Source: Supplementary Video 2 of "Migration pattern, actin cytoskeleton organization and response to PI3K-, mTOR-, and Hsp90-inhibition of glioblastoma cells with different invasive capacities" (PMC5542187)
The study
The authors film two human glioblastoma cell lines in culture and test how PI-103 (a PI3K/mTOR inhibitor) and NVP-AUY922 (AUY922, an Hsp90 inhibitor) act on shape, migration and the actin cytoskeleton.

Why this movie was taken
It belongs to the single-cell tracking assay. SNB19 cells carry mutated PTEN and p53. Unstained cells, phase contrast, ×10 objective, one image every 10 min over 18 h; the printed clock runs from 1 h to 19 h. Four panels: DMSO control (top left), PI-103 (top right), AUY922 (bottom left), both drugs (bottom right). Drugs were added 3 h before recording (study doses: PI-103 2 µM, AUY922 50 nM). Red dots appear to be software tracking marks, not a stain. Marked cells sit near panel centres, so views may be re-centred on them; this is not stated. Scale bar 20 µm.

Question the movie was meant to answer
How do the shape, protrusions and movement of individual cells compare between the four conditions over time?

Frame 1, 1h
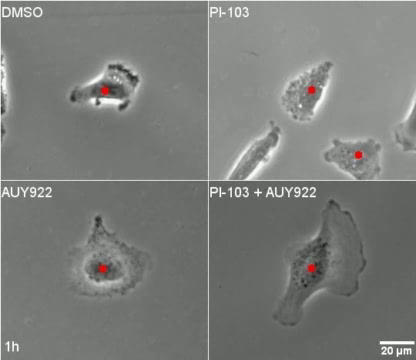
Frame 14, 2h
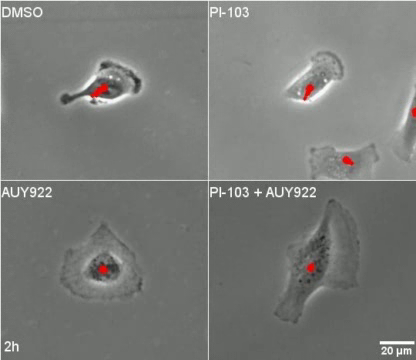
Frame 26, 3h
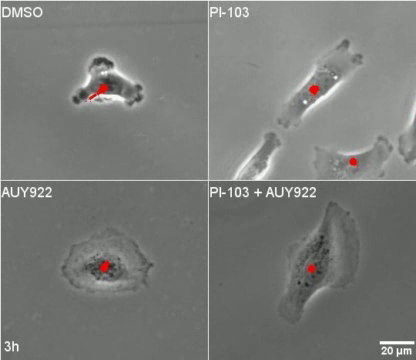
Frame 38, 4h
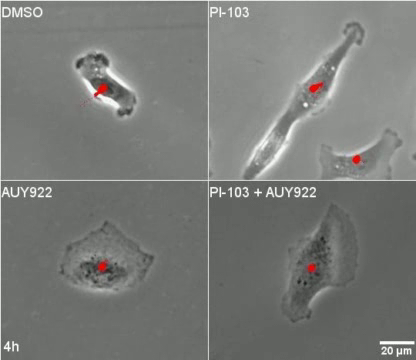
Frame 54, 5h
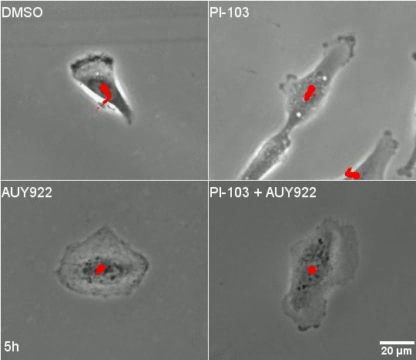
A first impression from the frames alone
A small dark body rides on the control cell for hours, passes through mitosis and apparently goes to one daughter. Seen: a small dark, elongated body lies just outside or on the trailing edge in most control frames from 1 h to 11 h, although the cell crawls tens of µm, so it is carried rather than fixed debris. It is beside the cell at 133, at the rim of the mitotic sphere at 139, beside the furrow at 142-148, and in the strand at 152-158. It then stays with the sister that moves away, and dark specks are still under that sister around 184-196. This changes the earlier notes: the 'dark swelling' in the bridge and the later stub probably come from this older body, not a new midbody. Established: midbody remnants from earlier divisions can persist on cell surfaces and be inherited unequally. Inference: it could be such a remnant, adherent debris, or a stable rear membrane fold. It is hard to resolve around 9 h, so continuity is probable, not proven.

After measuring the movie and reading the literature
Dark speck stays on cell through its division
In one control brain-tumour cell, a small dark lump rides at the rear for about 11 hours, stays beside the cell while it rounds up and divides, and leaves with one of the two daughters (one division seen); what the lump is was not tested, and stuck debris or an old cell remnant is most likely.

This is one cell, one division and one body. What the body is could not be tested, because the movie is unstained, and its identity is unresolved in two short gaps.

The first reader's observation otherwise holds. A small dark body sits at the concave rear edge of the control cell from the first image. By eye it is present in about 62 of 67 real images up to frame 133; the other five, 99-107, do not separate it from dark material in the cell. It is not fixed to the dish: in background-registered coordinates, checked on scratch lines, it has moved 38 µm by 133 and 77 µm by 213. It lay opposite to the coming hour's displacement in 60 of 61 images, but these windows overlap and come from one cell.

During mitosis the body stays outside the rounded cell (135-141), then lies beside the furrow. At 149-153 it is separate from the bridge; at 155-159 the two overlap. So the dark swelling in the strand probably includes the older body, as the reader proposed, and the new midbody may add to it. The body goes with the right daughter, which moves away; none is seen on the left.

Some measurements speak against one continuous object. Contrast doubles at 143-153, area rises to 66 px at 161 and falls to 10 px at 201, and the body that emerges at 179-181 is smaller and lower than the stub that folded over the daughter. The lump-and-curl shape seen before and after favours one object but does not prove it.

At about 2.5 by 5 µm the body is much larger than published secreted midbody remnants of 0.2-0.6 µm. Stuck debris or a shed fragment is the simplest reading; a larger bridge remnant is possible, and a membrane fold fits poorly with a rounded cell. In the other movie the DK-MG control cell also carries a dark body, but it does not divide, so inheritance has no repeat.

The source paper does not discuss the body in the passages read, though Figure 1A shows it unlabelled. The nearest papers opened already describe long-lived remnants and one-sided inheritance. One object must go to one daughter, so a single division says nothing about bias or movement. What remains is a modest caution: in this cell, the dark swelling on the bridge in phase contrast was probably not just a new midbody.

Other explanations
(1) Old midbody remnant, about 0.2. FOR: midbodies can persist 16 h or more and be kept by one daughter. AGAINST: secreted remnants are 0.2-0.6 µm, this body is about 2.5 x 5 µm; a remnant with bridge arms or several remnants is not excluded. Needed test: MKLP1 or CEP55 label; cannot be run.
(2) Rear membrane fold or retraction structure, about 0.1. FOR: rear position, an early stalk to the edge (frames 1-13), changing shape. AGAINST: persists outside the rounded cell (135-141) while other tails come and go. Needed test: membrane dye; cannot be run.
(3) Furrow body is a new structure unrelated to the earlier one, about 0.07. FOR: contrast and sharpness jump at 143. AGAINST: a body is seen at the same side in every image from 133 to 153. The new midbody may still contribute to the enlarged stub at 157-171.
(4) Fixed debris, artefact or tracking mark, about 0.03: contradicted by movement against the scratch lines.
Separate doubt: about 0.3 that the small late body (from 179) is not the stub of 161-171.

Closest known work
Nearest opened: PMC6174351 (passages read), a review of asymmetric midbody inheritance: same one-daughter outcome, but for the new midbody of that division. PMC6639393 (passages read): HeLa cells keep internalised midbodies 16 h or more; same persistence, but labelled and intracellular. PMC1750924 (passages read): a pre-existing aggresome goes to one daughter; same logic, but intracellular. PMC7994562 (passages read): secreted remnants 200-600 nm, smaller than this body. PMC2518865 (listing only): particles moved along cell surface protrusions, no inheritance. Left as new: only this unmarked single case of an apparently external body kept through one glioblastoma cell division.

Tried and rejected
Fixed debris: rejected by background registration checked on scratch lines. New midbody only: disfavoured by frames 133-153. Automatic tracking: partly failed (about 23-43, 51, 165, 177). Resolving 99-107 and 173-179: failed. Reading the PI-103 cells that part at about 91-115 as a division control: withdrawn, since another cell had just approached and division was not established. Not runnable: midbody, membrane or adhesion labels, original-resolution frames, more divisions, daughter-movement comparison. Searches for particles carried on migrating cells through mitosis gave no direct match; a limited search.

